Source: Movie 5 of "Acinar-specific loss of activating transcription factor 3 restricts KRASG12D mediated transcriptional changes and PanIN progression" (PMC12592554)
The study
The authors ask whether the stress-response transcription factor ATF3 acts within epithelial cells when oncogenic KRAS G12D starts pancreatic neoplasia. They compare mouse acinar cells, organoids and tissue expressing KRAS G12D with or without ATF3.

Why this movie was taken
It shows APK organoids (Atf3-/- Ptf1a-creERT/+ Kras G12D/+; germline Atf3 deletion, KRAS G12D switched on by tamoxifen). The organoid lines were established from pancreas two weeks after cerulein-induced injury, then passaged and seeded inside a Matrigel dome (the 'inclusion' model, 6000 cells per well). A companion movie shows organoids that have KRAS G12D and normal Atf3. Single panel, brightfield, no fluorescent marker, taken on an Incucyte S3 live-cell imager. The methods give one image every 6 h; the printed clock runs from 1 d 0 h to 7 d 0 h. The field is 10.28 x 8.19 mm; scale bar 2.40 mm.

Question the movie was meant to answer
How do the number, size and appearance of organoids lacking ATF3 change over the week after passaging?

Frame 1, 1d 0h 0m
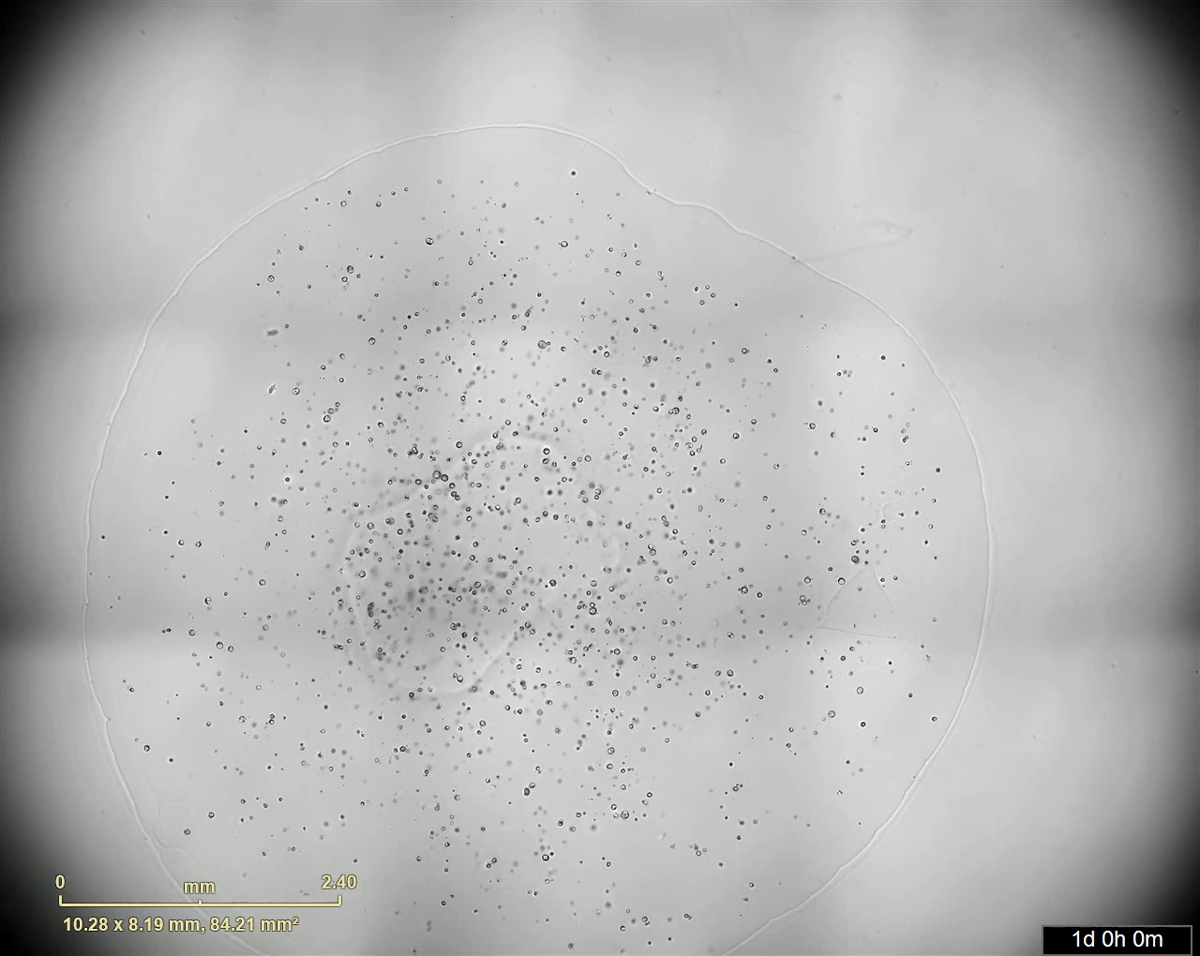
These organoids are pancreatic epithelial cells from mice in which tamoxifen switched on KRAS G12D in acinar cells and which lack ATF3 throughout the body. After injury, acinar cells can lose their enzyme-secreting identity and become duct-like (acinar-to-ductal metaplasia). Normally this is reversible, but oncogenic KRAS tends to lock it in and drive neoplasia. In Matrigel, a laminin-rich basement-membrane gel, such duct-like cells typically proliferate, polarise with their basal side against the matrix, and pump ions and water inward, so that a single layer inflates around a lumen. ATF3, induced by cell stress, helps reprogram acinar cells in other work. The experiment asks whether KRAS G12D epithelium can still survive, grow and form cysts without it; since no stroma or immune cells should persist after passaging, any defect would probably lie within the epithelium, though the comparison with the Atf3-normal line is essential.

One day in, the culture is at its starting stage: hundreds of separate, rounded cells or small clusters, mostly about 30–60 µm across, lie at different depths within the dome, most densely near its centre. Some have a pale centre inside a dark rim, possibly an early lumen, but refraction by a solid sphere could look the same. Viability cannot yet be judged.

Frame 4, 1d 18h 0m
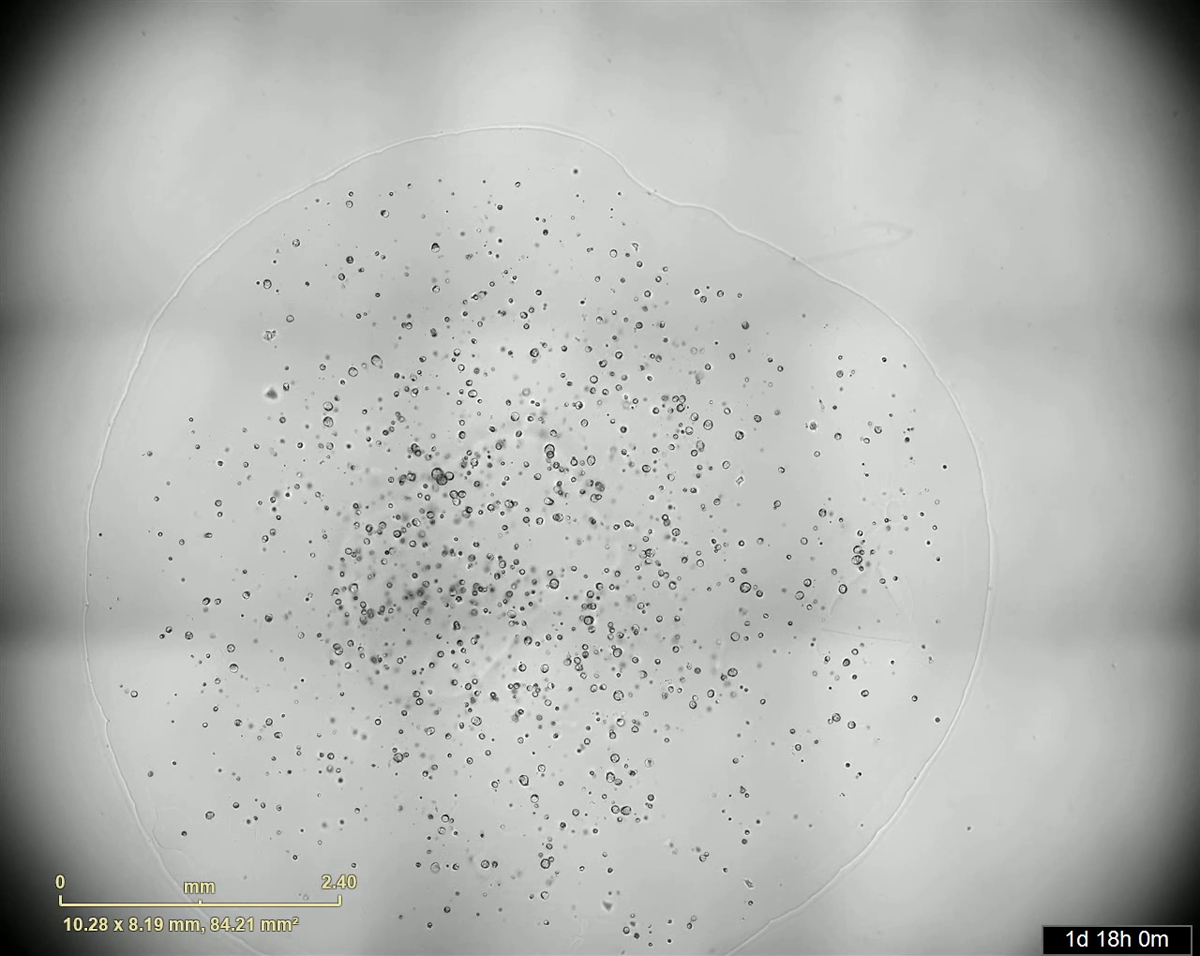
Many of the ATF3-null KRAS G12D organoids are viable and have begun to grow, probably as hollow cysts. Across the 18 hours they enlarge gradually and in place, with many now roughly 60–90 µm across and the largest near 100 µm or slightly more. The pale centre inside a thin dark rim becomes clearer as they expand, which favours a real lumen over refraction by a solid sphere. A typical isolated structure gains about 1.6-fold in volume, which one round of division could supply; only the fastest tenth gain 3.5-fold or more. In those, fluid secretion into a sealed lumen probably adds to proliferation.

Growth is uneven: many structures stay small and dark, perhaps quiescent, dying or started from fewer cells. Organoid number looks broadly similar, so the change is mainly expansion of existing structures, although a few enlarging neighbours now touch. A few cells near the dome's flanks instead become spindle-shaped or pale and angular, probably because they have reached the plastic and spread. ATF3 is therefore not strictly required to start growth; whether its loss slows or speeds it cannot be told from this line alone.

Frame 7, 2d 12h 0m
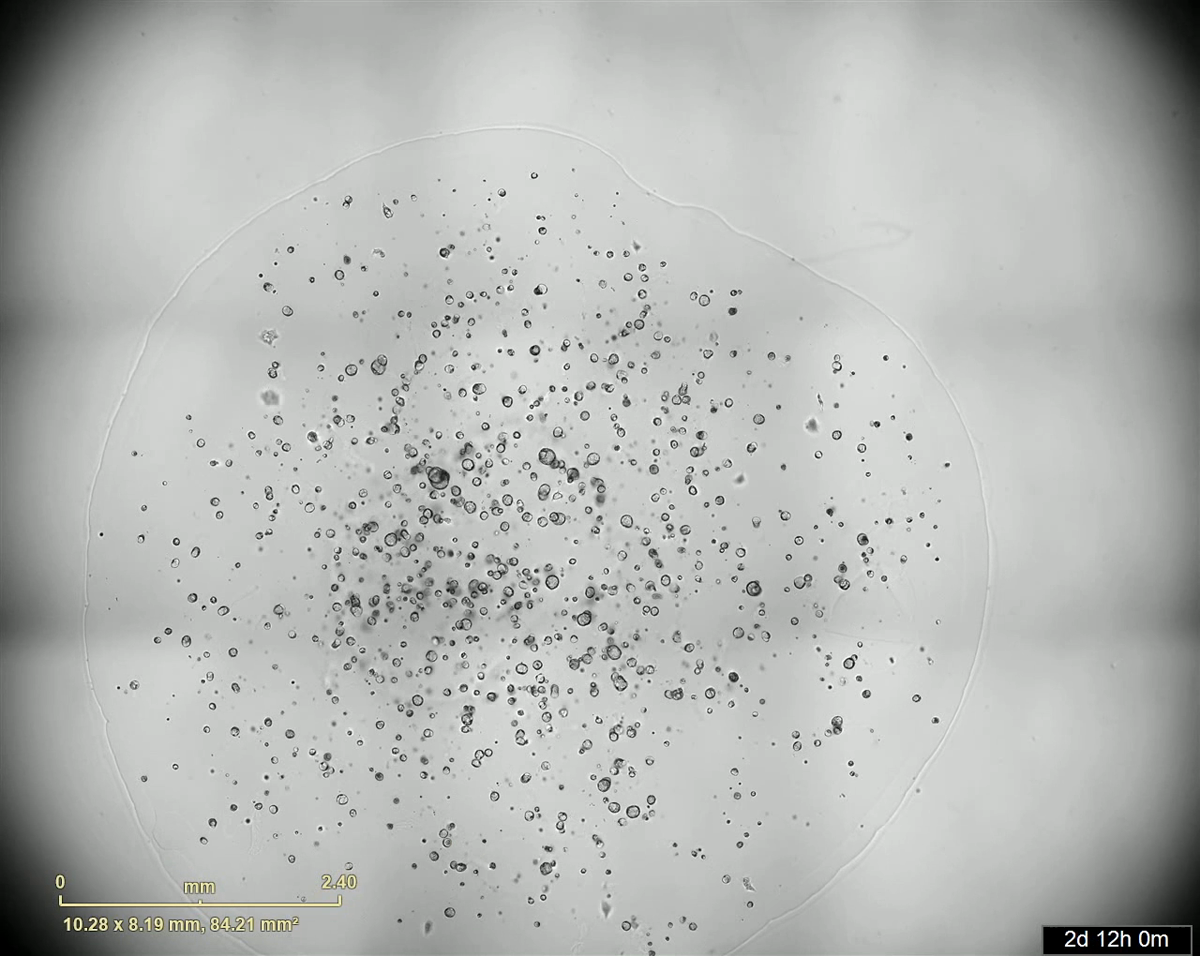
The ATF3-null KRAS G12D organoids keep expanding as cysts, steadily and without visible collapse. Many now measure about 80–120 µm, and the largest single cysts about 140 µm. Widening from about 75 to 100 µm, as among the faster growers, more than doubles the volume but increases the surface by about 1.8-fold. A single-layered wall could cover that with nearly one doubling of its cells, or fewer if they flatten. Proliferation and fluid secretion are therefore probably still working together, and the clearer pale centres inside distinct rims support this.

Growth is increasingly unequal: large cysts sit beside small, dark bodies that have barely changed and may be arrested or dead. Near the dome's centre, two organoids that were already touching now share one outline almost 200 µm long, with a dark inner boundary. They may be fusing, but overlap at different depths would look similar. Such crowding could lower the apparent count without death. ATF3 loss has thus not blocked sustained growth so far.

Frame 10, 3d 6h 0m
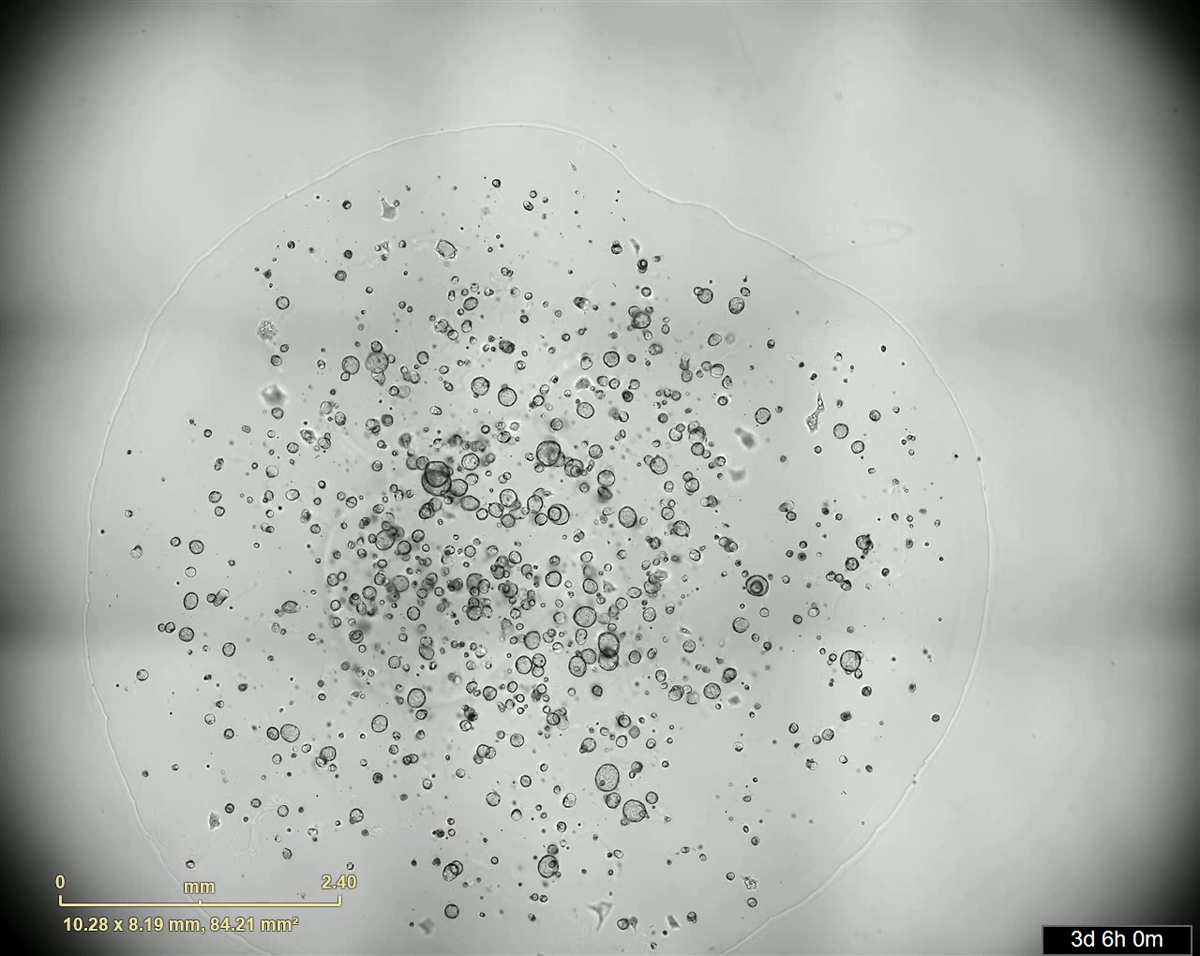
The ATF3-null KRAS G12D cysts continue to inflate, with no slowdown or widespread collapse over these 18 hours. Many now measure about 110–160 µm and the largest approach 250 µm. Their smooth, round outlines and pale centres fit a sealed epithelium holding luminal fluid under pressure while the wall adds or stretches cells. Small, dark bodies still lag behind, so the growing fraction dominates by size more than by number.

The large touching pair near the dome's centre keeps its internal boundary, as does a newly overlapping pair below it. That weakens the case for fusion and suggests separate cysts pressing together or lying at different depths.

A second behaviour is also clearer: some structures become pale and angular. These epithelial cells have probably reached the plastic beneath the gel, attached and spread as flat sheets. The change can reverse: near the dome's upper edge a round cyst darkens, flattens by 3 d, and has a sharp oval rim again 6 hours later. A patch toward the flank appears to join a small spindle-shaped neighbour, giving an elongated structure of roughly 300 µm. Spreading would remove cysts from a count of round organoids without death, although local collapse cannot be excluded.

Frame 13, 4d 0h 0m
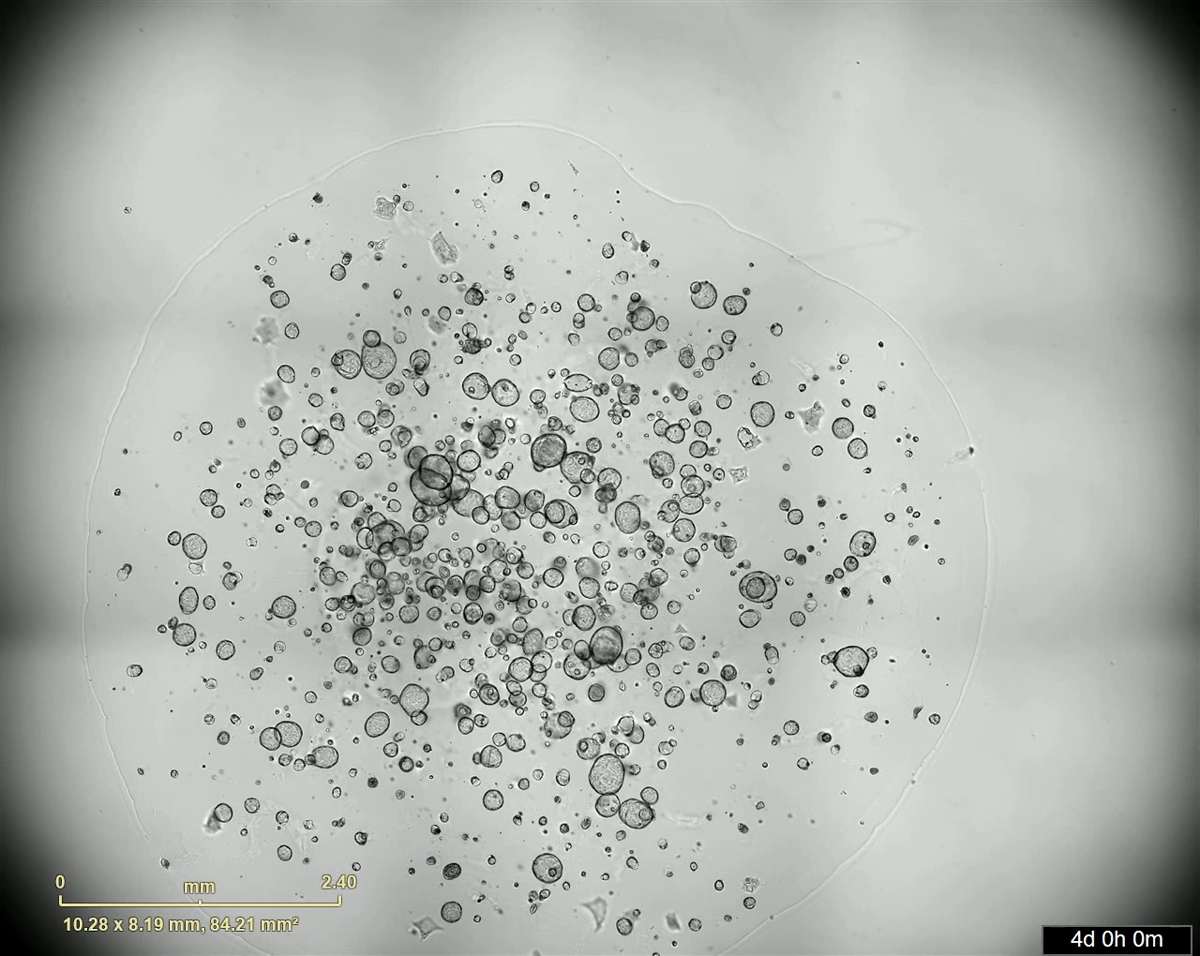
The ATF3-null KRAS G12D cysts are still inflating, and the fastest are now probably thinning their walls as well as adding cells. Many measure roughly 150–220 µm and the largest about 300–370 µm. One cyst in the upper part of the dome widens steadily from about 195 to 300 µm, raising its volume nearly fourfold and its surface about 2.4-fold. One division per cell in 18 hours would not cover that, so luminal pressure probably also stretches the epithelium. Small, dark bodies persist beside them, widening the size range.

The largest touching cysts keep distinct boundaries as they enlarge, so fusion still has no clear support.

Near the upper edge of the dome, the cyst that had regained a sharp rim flattens again into a pale, angular patch, probably as its cells spread on the plastic. The elongated structure on the flank shortens and broadens, so its cells seem to be remodelling. Neither change establishes death.

Some small bodies now travel instead of inflating. On the lower flank a spindle-shaped one moves outward about 220 µm, roughly 12 µm per hour, and leaves a faint track. A compact one near the upper edge also moves toward the dome's rim. They are probably crawling on the plastic or along the gel's underside; their polarity and cell type are unmarked.

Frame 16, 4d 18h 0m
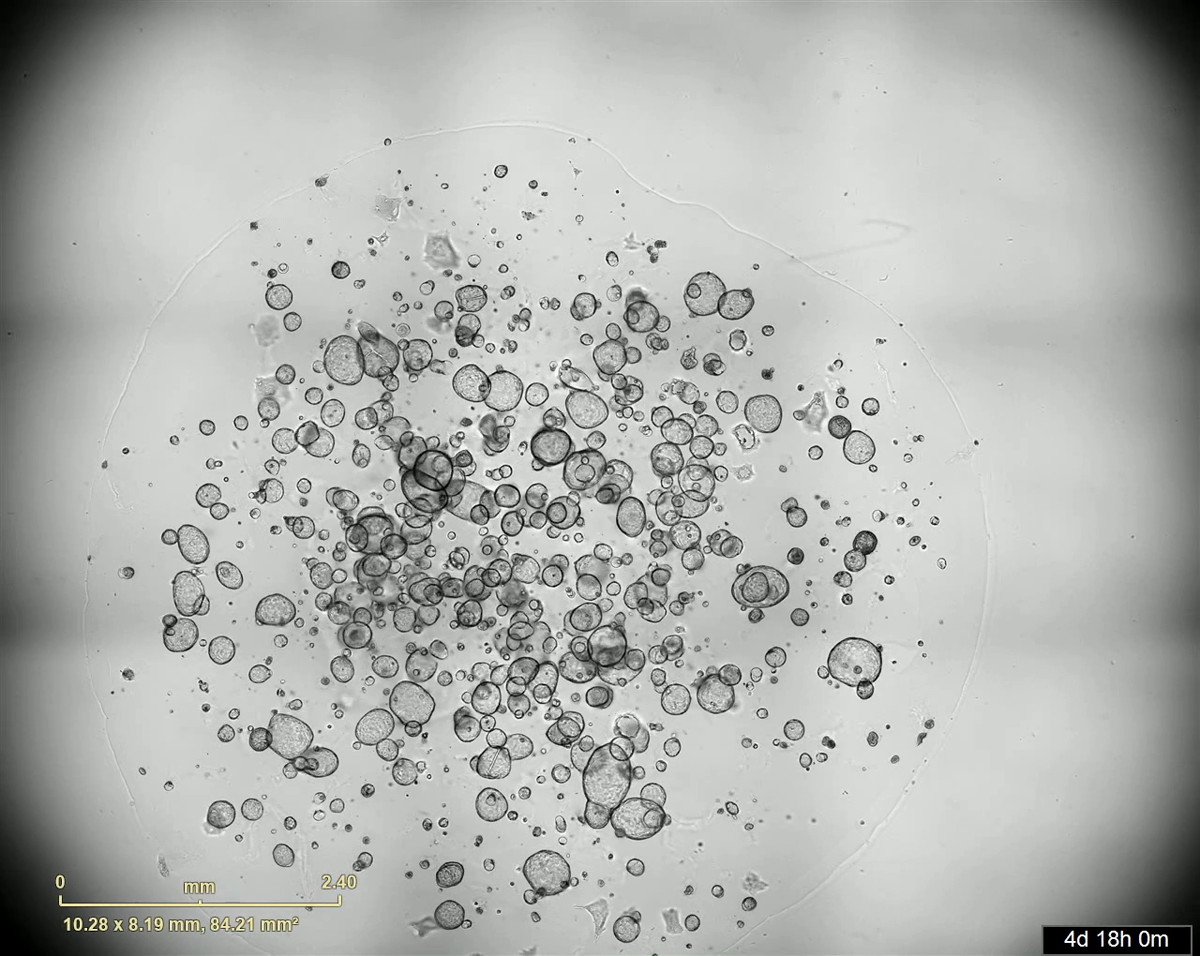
The ATF3-null KRAS G12D cysts keep growing overall, but some now lose volume, so fluid balance as well as cell number is setting their size. Many measure about 200–300 µm and the largest 400–500 µm. On the outer flank, an isolated cyst stays near 300 µm for about 12 hours, then reaches roughly 450 µm within 6. Cell division could not supply so much surface so quickly; its wall probably stretches or unfolds, or the cyst flattens against the plastic.

Nearby, two cysts shrink and darken, and one of the large upper pair creases and folds. Probably these epithelia leaked or ruptured and lost luminal fluid; dark walls alone do not prove death. In this same 6 hours, organoids shift relative to one another about twice as far as in the preceding steps. A medium change or other handling could therefore have jolted the gel or altered osmolarity and contributed to both the jump and the collapses.

The pale patch near the dome's upper edge rounds into a cyst, enlarges, then flattens again. Its cells can probably reseal and refill, perhaps while still attached. The compact migrating body meanwhile reaches the dome's rim and trails a faint wake. Without ATF3, much of the epithelium still expands, though not every cyst holds its volume.

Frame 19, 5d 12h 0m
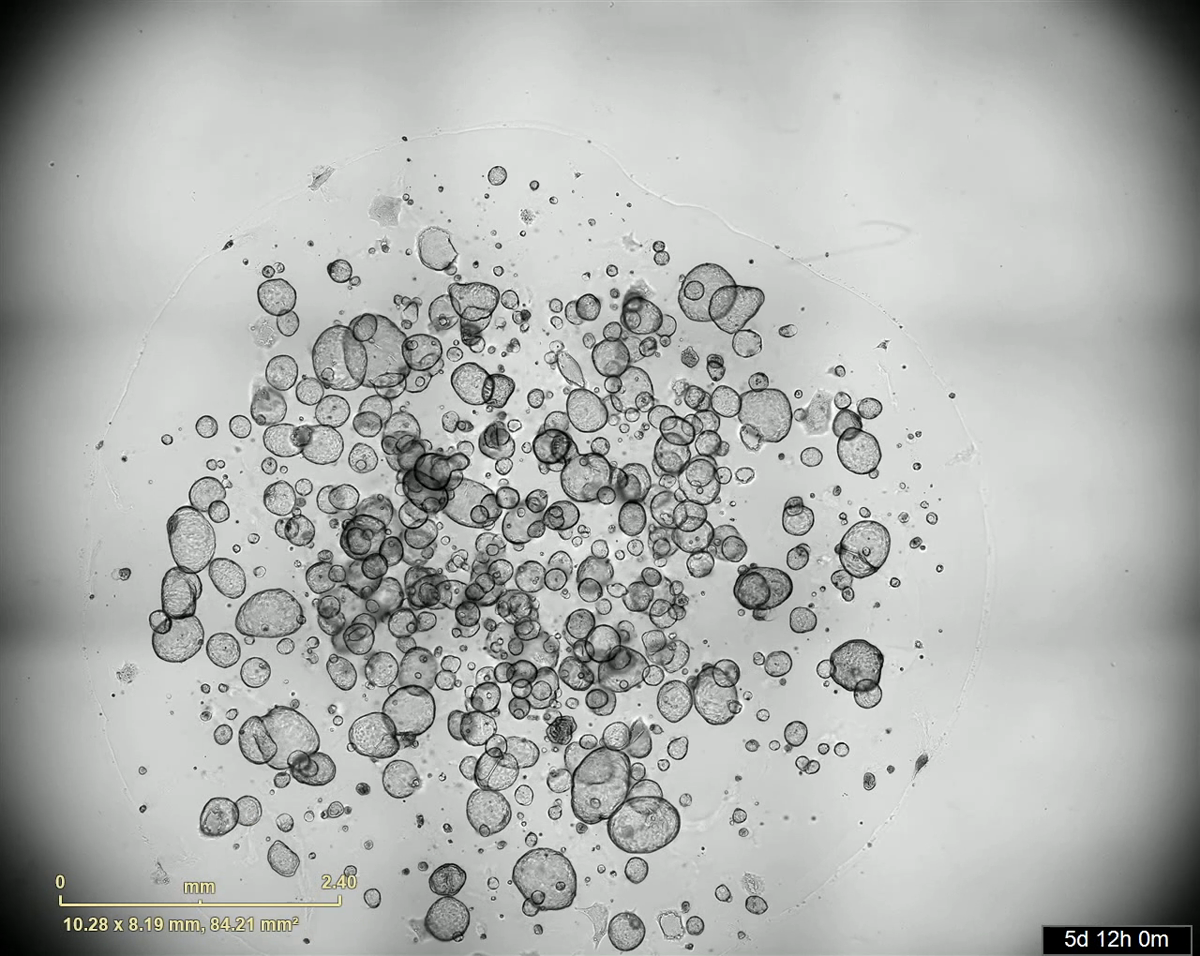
The ATF3-null KRAS G12D cysts still expand overall, but some now cycle between losing fluid and refilling. Many measure about 250–400 µm and the largest reach 500–600 µm. The dark, shrunken cyst on the outer flank re-expands over 18 hours to a pale cyst of roughly 430 µm, and the creased member of the large upper pair is round again within 6 hours. Such recovery implies living epithelium that reseals and pumps ions and water back into its lumen, so those earlier collapses were not terminal. Live-imaged pancreas and bile-duct tumour organoids also inflate, suddenly collapse and expand again (PMC7903752), so the behaviour need not be a consequence of ATF3 loss.

Other cysts move the opposite way. One member of a central pair crumples from about 370 to 260 µm in the last 6 hours, and the flank cyst that had jumped to 450 µm enlarges slightly, then darkens and contracts. Stretched walls probably leak or tear when pressure exceeds junction strength; reduced secretion or cell death remains possible. A single size measurement therefore mixes growth with the phase of this cycle.

At the upper rim, the body that had migrated there elongates and begins to spread as a thin sheet, which suggests that part of this epithelium can leave the cyst state.

